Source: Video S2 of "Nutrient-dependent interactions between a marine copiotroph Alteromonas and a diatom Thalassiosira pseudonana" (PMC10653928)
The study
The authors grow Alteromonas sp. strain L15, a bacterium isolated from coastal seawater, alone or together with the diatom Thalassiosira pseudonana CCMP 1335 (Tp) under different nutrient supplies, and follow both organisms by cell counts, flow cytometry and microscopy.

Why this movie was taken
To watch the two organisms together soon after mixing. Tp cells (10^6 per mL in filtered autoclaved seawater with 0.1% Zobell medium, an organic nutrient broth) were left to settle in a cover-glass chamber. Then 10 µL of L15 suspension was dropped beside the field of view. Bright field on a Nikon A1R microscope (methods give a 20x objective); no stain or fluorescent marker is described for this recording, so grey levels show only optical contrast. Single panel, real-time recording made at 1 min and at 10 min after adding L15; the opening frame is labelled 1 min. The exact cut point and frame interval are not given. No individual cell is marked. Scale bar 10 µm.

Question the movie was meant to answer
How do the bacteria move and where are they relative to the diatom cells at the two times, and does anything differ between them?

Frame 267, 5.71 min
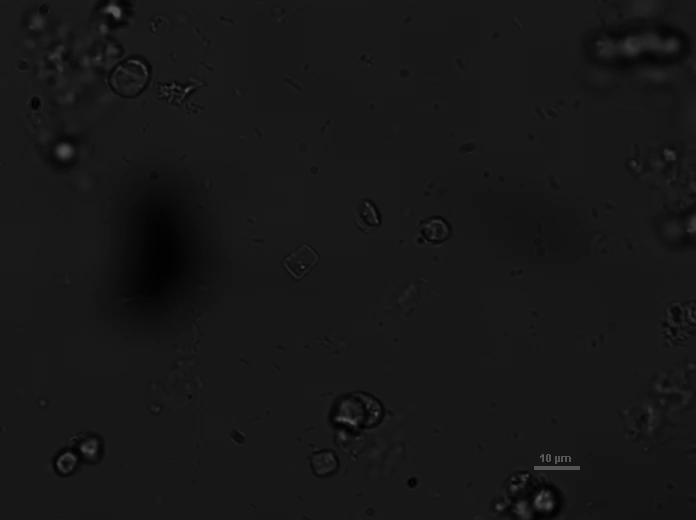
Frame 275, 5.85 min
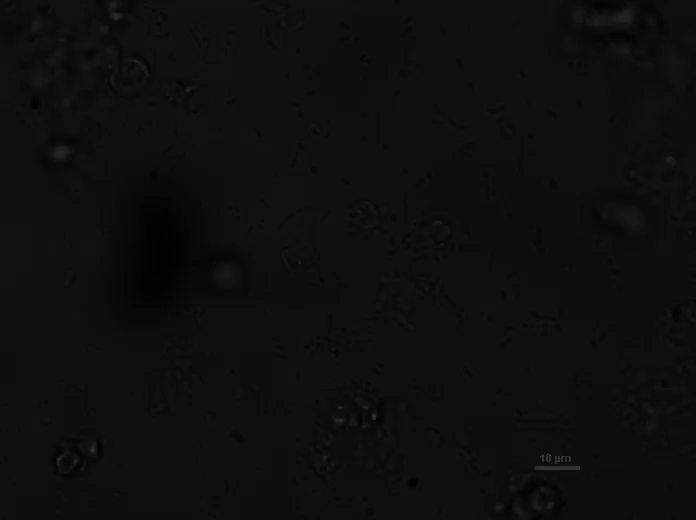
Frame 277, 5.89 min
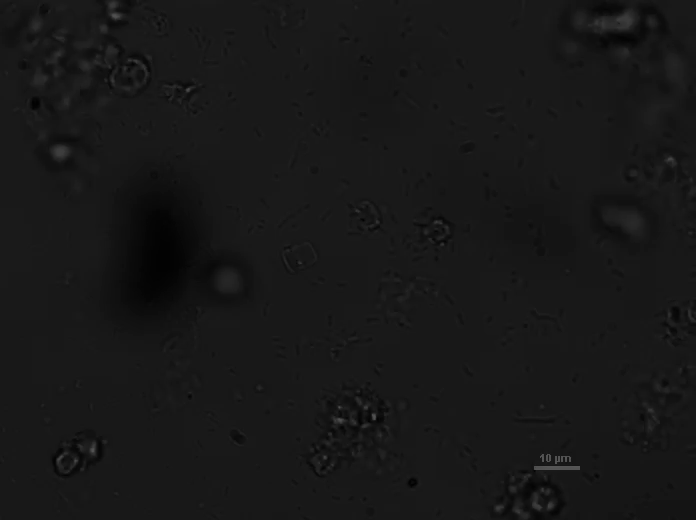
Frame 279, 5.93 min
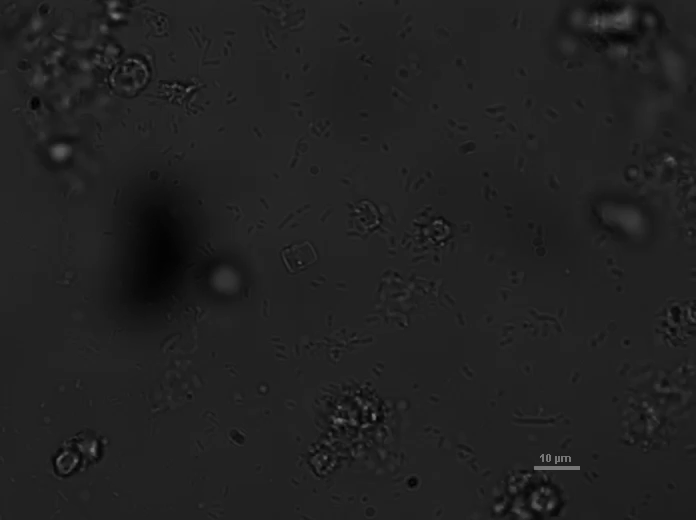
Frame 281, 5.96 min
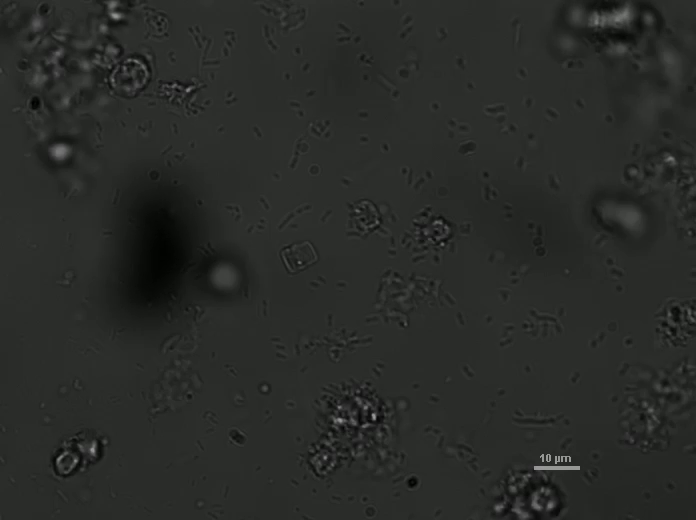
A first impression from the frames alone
L15 coats some diatoms densely and leaves close neighbours almost bare. Seen: by the second clip, rods bristle from both mid-field diatoms and the lower clump, while the pale rectangle about 10-15 µm away carries almost none and the lower-left pair has only knobs. Many rods lie on the glass around the rectangle, so lack of nearby bacteria does not explain it. Known: motile marine bacteria can respond to algal exudates, and surface chemistry changes with diatom state. Inference: diatom state (leaky, healthy, dead or empty) or an adhesive polymer on some cells sets which are colonised. Contents alone do not predict it, because a pale ring-shaped cell is coated and the pair with contents is not.

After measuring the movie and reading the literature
Bacteria crowd some diatoms, not a pale one
In one field, by the ten-minute clip, swimming bacteria crowded the edges of 3 of 5 measurable diatoms (one single cell and two touching cells in a clump), while 2 of 5, including a pale rectangular cell, had no more rods at their edge than bare glass would; why is untested.

First, what could not be tested: no movie shows chlorophyll, viability or surface polymer for these cells, and there is no empty-shell or bead control. The cause of uneven attachment is therefore open.

What is seen is narrower than the first reader wrote. Bacteria reached the whole field: rods on open glass rose from 0.95 to 2.63 per 100 um2 between the clips. I compared each diatom's edge with the same ring laid 400 times on bare glass. Three of five measurable cells exceed every placement: the right mid-field cell (9 spots against 1.9), the top of the lower clump (14 against 2.8) and its square cell (10 against 1.75). Two of five do not: the pale rectangle (3 against 2.0, P=0.32) and the left mid-field cell (3 against 1.9, P=0.30). So the count does not separate the rectangle from the left cell. By eye the left cell has rods on one side and the rectangle is cleaner. Nor is the rectangle avoided, since it matches glass.

The two clump cells touch, were slightly above glass in the first clip, and one ring includes part of a third diatom. Independent crowded sites number two. The lower-left pair is out of focus where my detector misses visible rods, so it says nothing.

An empty shell is my leading guess for the rectangle, at about 40%. Its outline is thin and pale, its contents weak, and it turned 15-20 degrees between clips, so it is loosely held. Several results speak against contents as the rule: the crowded square cell had similar inner texture at first (15.3 against 14.5), the left mid cell has contents but stays at glass level, and cells with contents stay lightly loaded at top left and in Video S1. Chance with early arrivals recruiting more, help from neighbours, and sticky polymer remain. Size alone does not explain one comparison: the rectangle and the square cell both measure 29 um2.

Video S1 shows uneven loading by eye but no bare rectangle; Video S3 cannot test it.

The paper reports only general colonisation for this movie and plots spread in attached bacteria elsewhere. Figs S10 and S12 could not be displayed. Uneven attachment between neighbouring diatoms is known (PMC4380156; PMC6288172). What remains is a modest live example from one field, without a cause.

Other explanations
1. Chance, timing and positive feedback (about 25%): cells gain rods at different times and early arrivals recruit more. For: left mid cell intermediate; Video S1 cells load at different times. Against: three cells beyond 400 of 400 glass placements; but glass is not the right null for diatom-to-diatom spread, and 5 cells cannot test that spread.
2. Neighbour or debris effect (about 15%): two of three crowded cells are in one clump that was already above glass. Against: the isolated right cell was crowded too.
3. Sticky surface polymer differing between cells (about 15%): precedent in PMC4380156; the rectangle is loosely held. No stain.
4. Optics (about 5% for the rectangle, main problem for the lower-left pair): rectangle and nearby rods are sharp together, but a rod on its face would be hard to see.
Size: not sufficient for one comparison; the rectangle and the crowded square cell both measure 29 um2 in clip 1.

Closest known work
Nearest: PMC4380156 (opened): bacteria prefer encapsulated Achnanthidium cells over non-encapsulated neighbours, by SEM counts in biofilms. Same: neighbouring diatoms of one culture differ in attached bacteria. Different: another species, biofilms grown for days, and a shown surface correlate. What is left here is only a live view within 10 min with Alteromonas and T. pseudonana, without a cause.
PMC6288172 (opened): 7-54% of single Thalassiosira/Chaetoceros cells gave an epibiont signal by molecular assay; uneven carriage is known; no live imaging.
PMC10653928 (source, opened): attached L15 per cell varies and is linked to length.
PMC13059764 (passages opened): diatom growth phase alters A. macleodii behaviour; population level.
PMC13710752 (passages opened): A. macleodii attaches to T. rotula by 5 h and moves toward its exudates; no spared cells in passages read.
PMC4763246 (passages opened): another algicidal bacterium moves toward and attaches to T. pseudonana; no per-cell comparison in passages read.
PMC11559031 (abstract only): model with healthy, senescent and dead algae.

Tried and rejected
Stage drift: rejected from the fixed dot and unchanged marks; two registration patches failed and were set aside. First ring counts included cells' own edges, replaced by the glass-placement test. Bacterial shortage near the rectangle: rejected by nearby rods. Active avoidance of the rectangle: not supported (P=0.84). 'Dense coat on both mid-field cells': supported for 1 of 2. 'Bare lower-left pair': untestable. Total spot counts in Video S1 (618, 550, 671, 788) mix debris with rods and were not used.

